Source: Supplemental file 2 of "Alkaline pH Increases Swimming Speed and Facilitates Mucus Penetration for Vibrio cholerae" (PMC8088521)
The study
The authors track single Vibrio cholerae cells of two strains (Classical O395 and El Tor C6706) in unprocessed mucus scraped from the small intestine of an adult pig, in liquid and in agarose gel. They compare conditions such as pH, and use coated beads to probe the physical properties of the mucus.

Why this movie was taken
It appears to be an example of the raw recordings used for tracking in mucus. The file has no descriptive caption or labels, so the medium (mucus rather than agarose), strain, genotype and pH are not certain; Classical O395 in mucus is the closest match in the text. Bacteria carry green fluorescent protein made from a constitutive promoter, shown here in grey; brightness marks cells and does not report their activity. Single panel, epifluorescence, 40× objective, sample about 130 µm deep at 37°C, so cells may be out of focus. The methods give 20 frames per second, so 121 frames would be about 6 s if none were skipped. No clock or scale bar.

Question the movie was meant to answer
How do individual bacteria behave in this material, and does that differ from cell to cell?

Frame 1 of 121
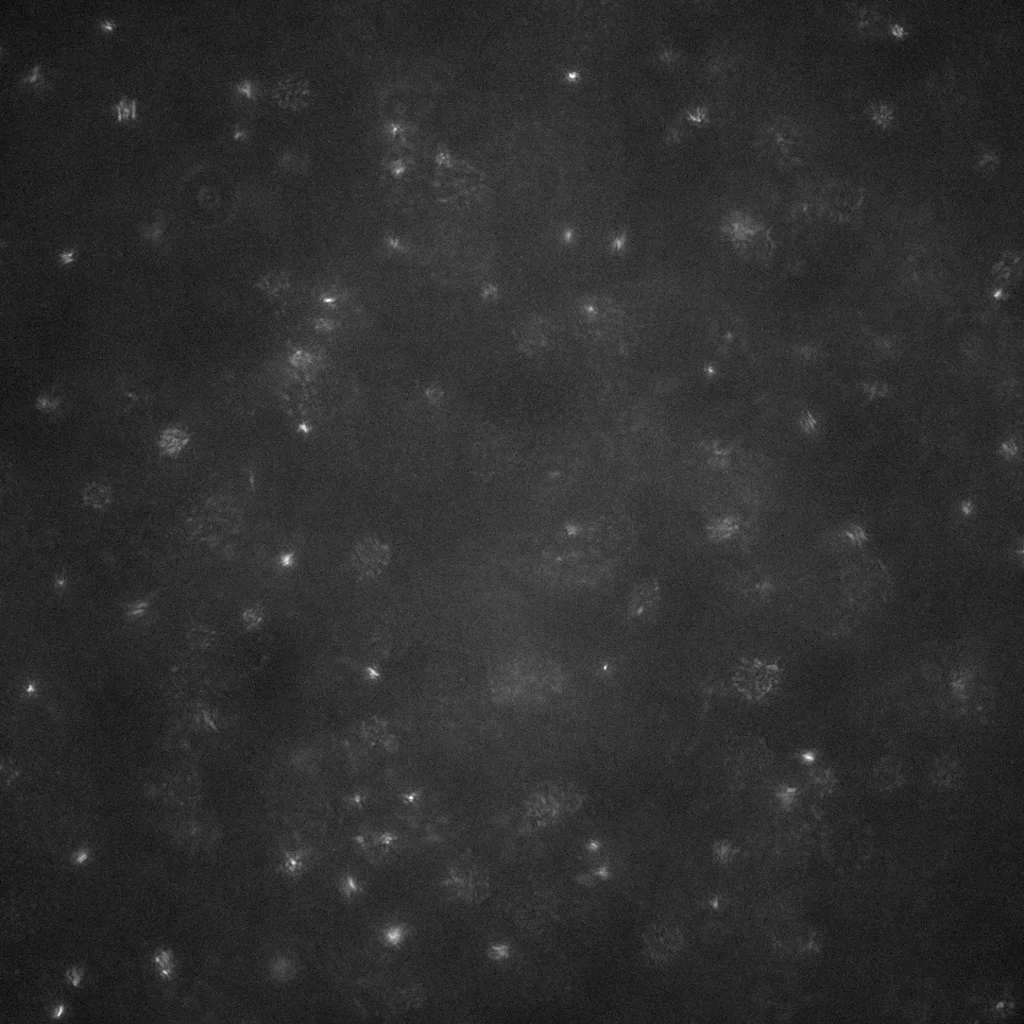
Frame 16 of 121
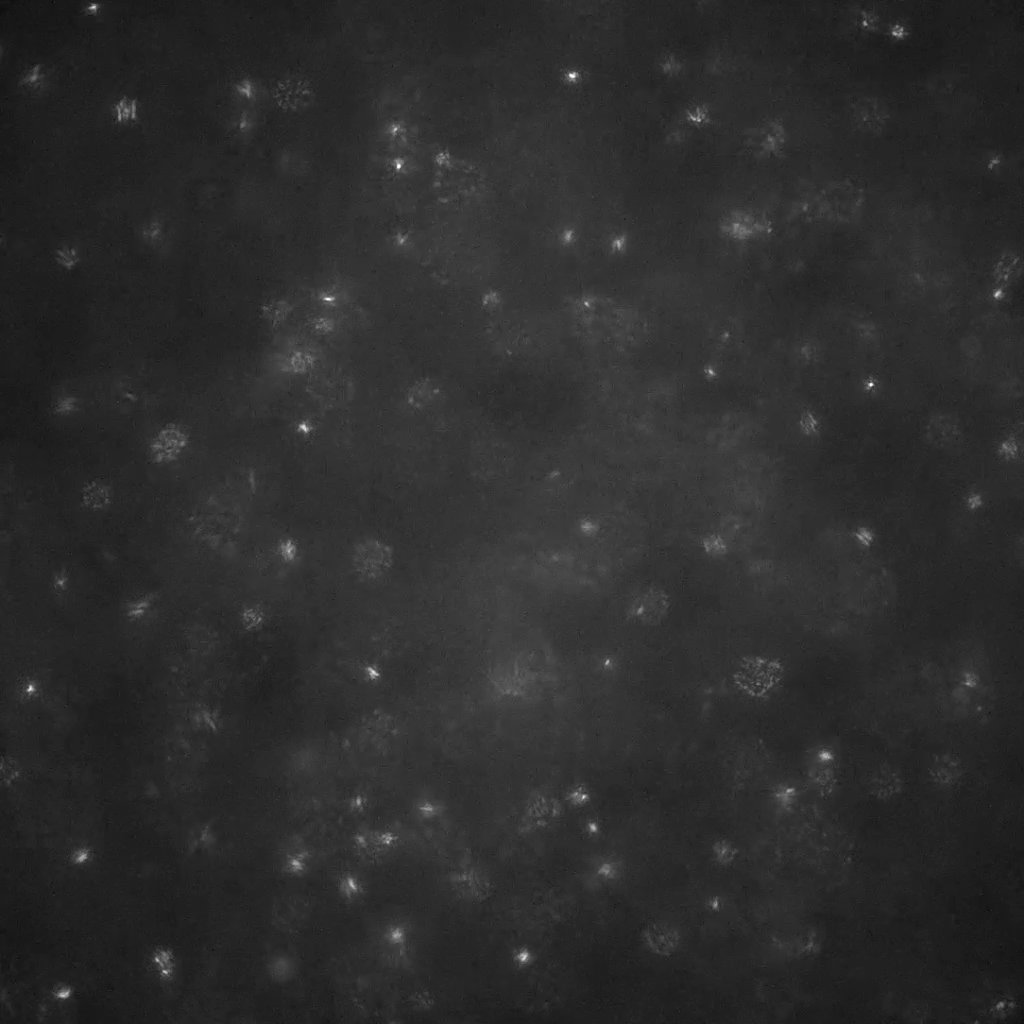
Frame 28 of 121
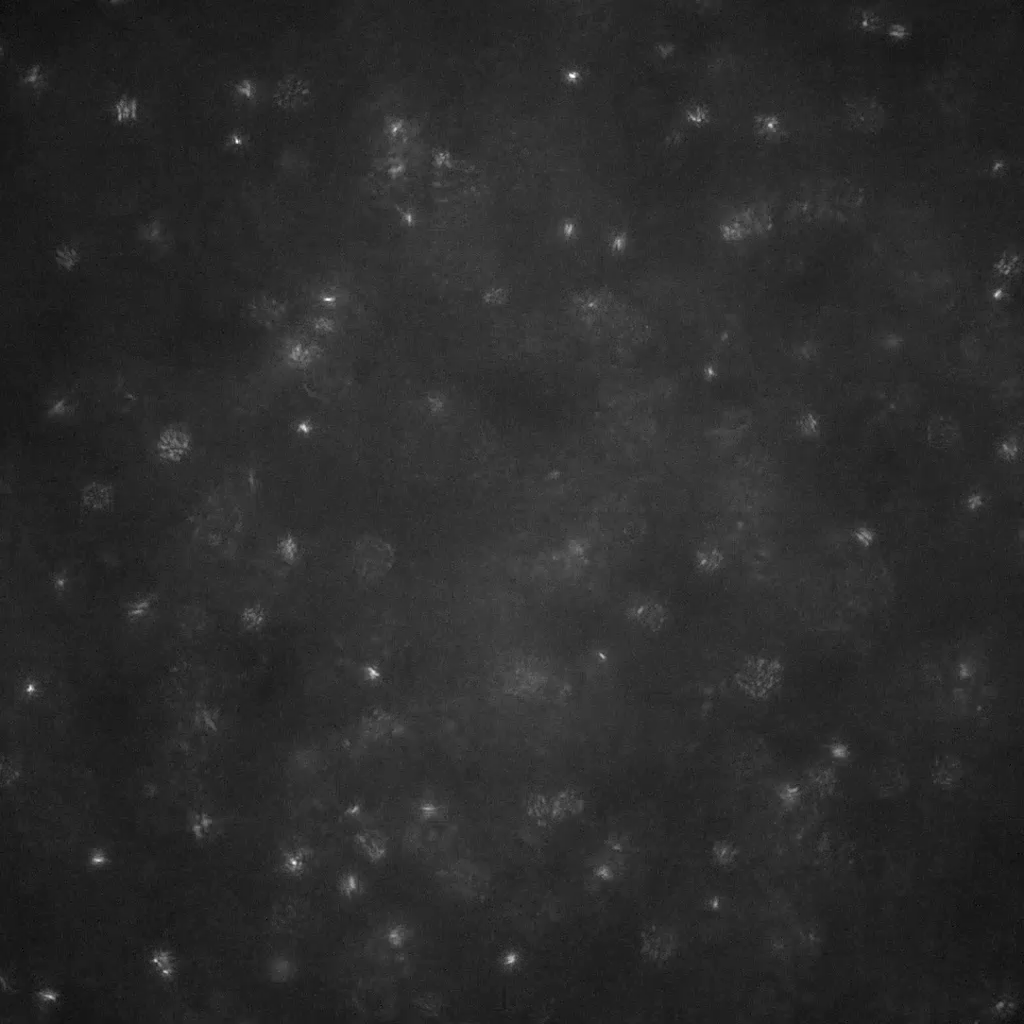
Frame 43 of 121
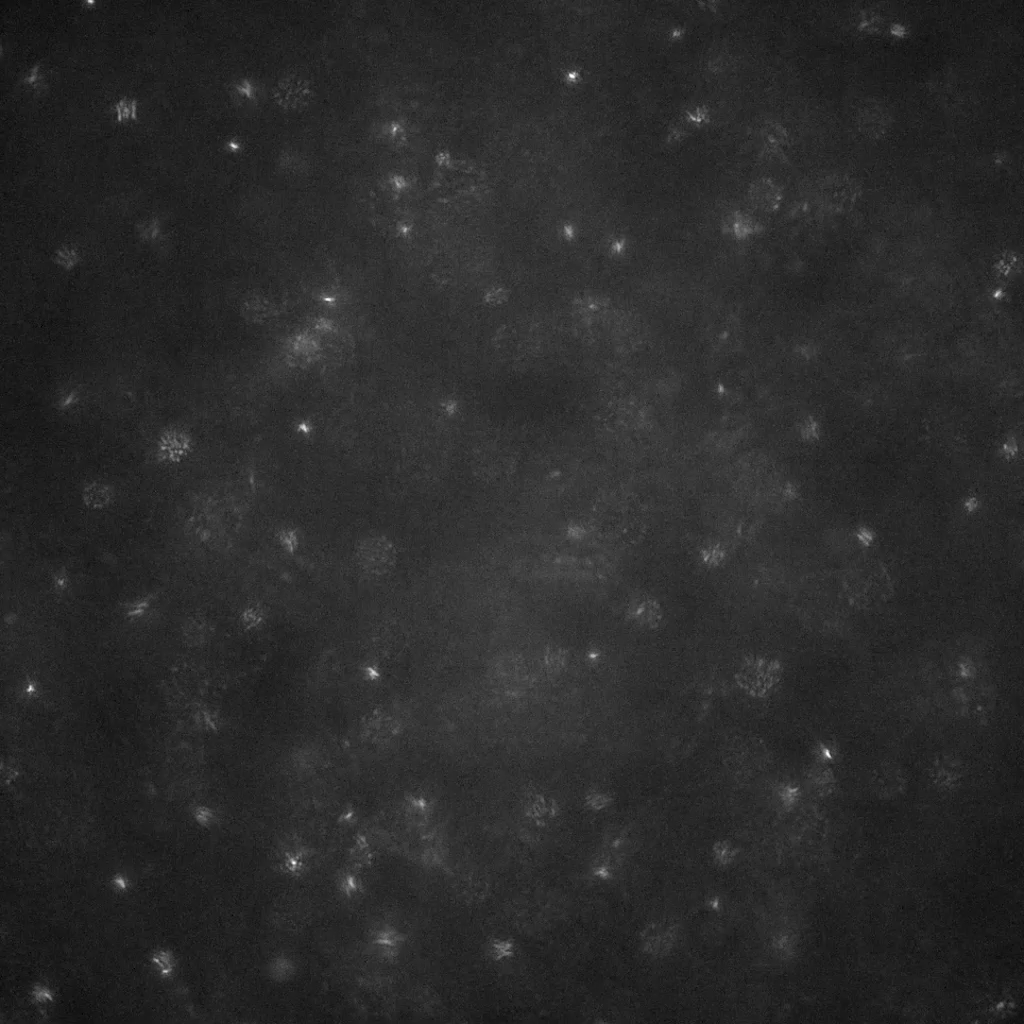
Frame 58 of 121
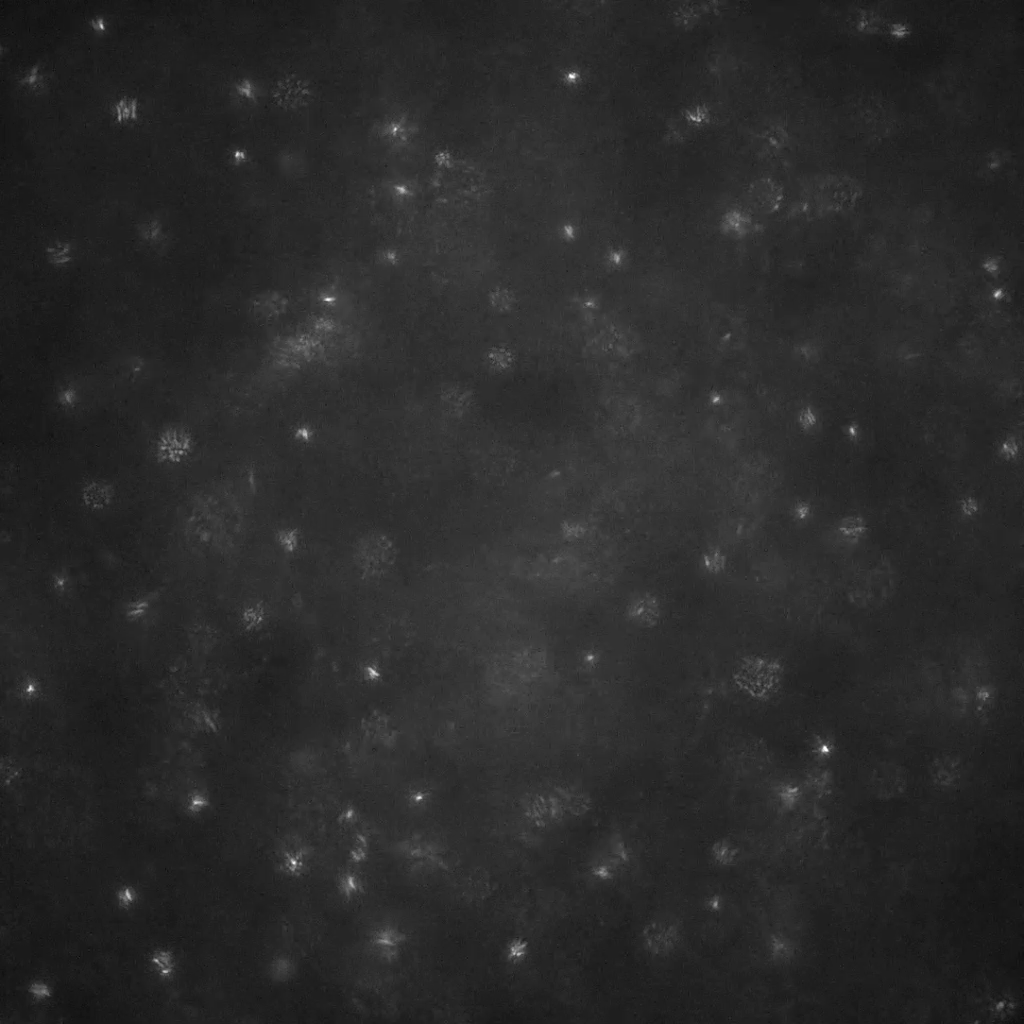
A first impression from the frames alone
Stair-step progress: one cell stalls repeatedly but keeps the same general heading. Frames: the cell holds in frames 1–21, has stepped by frame 25, turns and steps again by about frame 42, then makes further steps in about frames 58–66, 80–88 and 93–97. Small retreats come between steps, but net displacement across the movie is clearly one way. The notes describe these bouts separately; joined together they form a ratchet-like track. Knowledge: reversals should often send a trapped cell back. Inference: this cell may resume after a stall without losing its heading, because a fibre or channel guides it or because stalls are motor pauses rather than reversals. That would make stalling compatible with net mucus penetration.

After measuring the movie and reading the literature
One cholera cell's stop-and-go trip through mucus
One cholera bacterium made more net progress than any other cell tracked for most of this movie by swimming, stalling and restarting, roughly forward after three of five halts and sharply turned after two, whereas about two thirds of the stalls measured in other cells ended in a backward turn.

What cannot be tested here comes first. Flagella and mucin strands are invisible and no mutant movie is supplied, so why a stall ends is inference.

The stepwise progress is real. The cell holds for 18 frames, then alternates legs of about 14-36 px with halts, ending 109 px from its start after a 208 px path. That is the largest net displacement among 23 mobile cells tracked for most of the movie. The field does not drift, two trackers agree, and copied frames were removed.

The steady heading is only partly there. Three of five halts end 44-51 degrees from the entry direction, two at 143 and 113. Twice the cell backs up about 10 px, mostly along its own path. The route is S-shaped with a rightward end.

The rod itself shows that halts differ. At frames 32-37 it backs up and swings through about 143 degrees, leaving with its former rear end first; this holds under four other filter settings. A small bend in the path thus hides a large body turn. A backward run followed by a flick would do this, but that is inference. At frames 45-54 the rod keeps its angle and leaves along its axis, as a pause would give.

Other cells argue against a rule. Of 72 stalls in 42 cells, 48 end more than 90 degrees from entry and 31 more than 150; the median is 132 and stays at 124-150 under other settings. The detector recovers known simulated turns and finds nothing in noise. Against my reading, 18 of 72 exits are below 60 degrees, only 22 of 42 cells are mostly backward, and in the strictest set 9 of 19. The target's net displacement also beats shuffles of its own steps (P 0.002-0.01) and a pooled null (P 0.008), though it was chosen for its progress and its reversals come late.

This is close to what is known. V. cholerae in agar leaves stalls at a median of 122 degrees, with turning named as the main escape. Forward exits from short stalls are known in P. putida, and short backward runs that aid spreading are known in O395. The source paper reports intermittent catching and draws such tracks, but no angle across a stall. Left as new are a small estimate in probable native mucus and one body pivot. Stalling is compatible with net progress, but no guiding strand or memory is needed to explain it.

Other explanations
1. Heading memory or motor pauses as a general rule: about 5%. For: 3 of 5 halts at 44-51 degrees, one leaving along an unmoved body axis. Against: the pivot at 32-37, two sharp turns, and 48 of 72 backward exits elsewhere. For this cell alone, a pause at 45-54 is quite possible.
2. Fibre or channel guiding this cell: 10-15% as a contributor. For: both larger retreats retrace the same line. Against: headings change 36-74 degrees between most legs; a self-made track or plain run-reverse also gives retracing. Untested without labelled mucin.
3. Two cells joined, or gel flow: under 2%. Two trackers agree; the ten nearby cells that hold position move about 4 px or less, most about 1 px.
4. Chemotactic drift: under 5%, untested. No common direction by eye.

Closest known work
Nearest: PMC13554207 (opened), 3D tracking of V. cholerae in agar: swim-stall pattern, median entry-to-exit angle 122 degrees over 103,677 wild-type stalls, turning proposed as the main escape. Same species and same measurement. Differs: agar, 3D. Left as new: only a small 2D estimate in what is probably native mucus (132 degrees, 72 stalls) and one body pivot.
PMC12205082 (opened): Pseudomonas putida in agar; exit angles peak at 180 degrees, with a second peak near 0 for stalls under 1 s, so forward exits are known too.
PMC8478464 (opened): V. cholerae O395 in buffer and mucin solution; run-reverse-flick with short backward runs.
PMC13188907 (opened): Pseudomonas aeruginosa in soft agar; pauses with reorientation and broad exit angles.
PMC6609767 (opened): Escherichia coli and Bacillus subtilis in cervical mucus retrace their tracks on reversal.
PMC6502825 (abstract only): E. coli hopping and trapping in porous media.

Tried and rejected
Drift and flow: absent near the cell. Copied frames: removed. Identity swap: not seen by two trackers. The stall-only detector missed the target's late reversals, giving three misleadingly small angles (P 0.014 against other cells); direct entry and exit headings corrected this. Dim blobs and jumps could fake reversals: restricting to bright tracks without jumps kept the median at 126-150. The earlier wording that most other cells leave backwards was too wide: by cell it is 22 of 42, and 9 of 19 in the strictest set. Shuffle P values are kept as evidence against my reading.

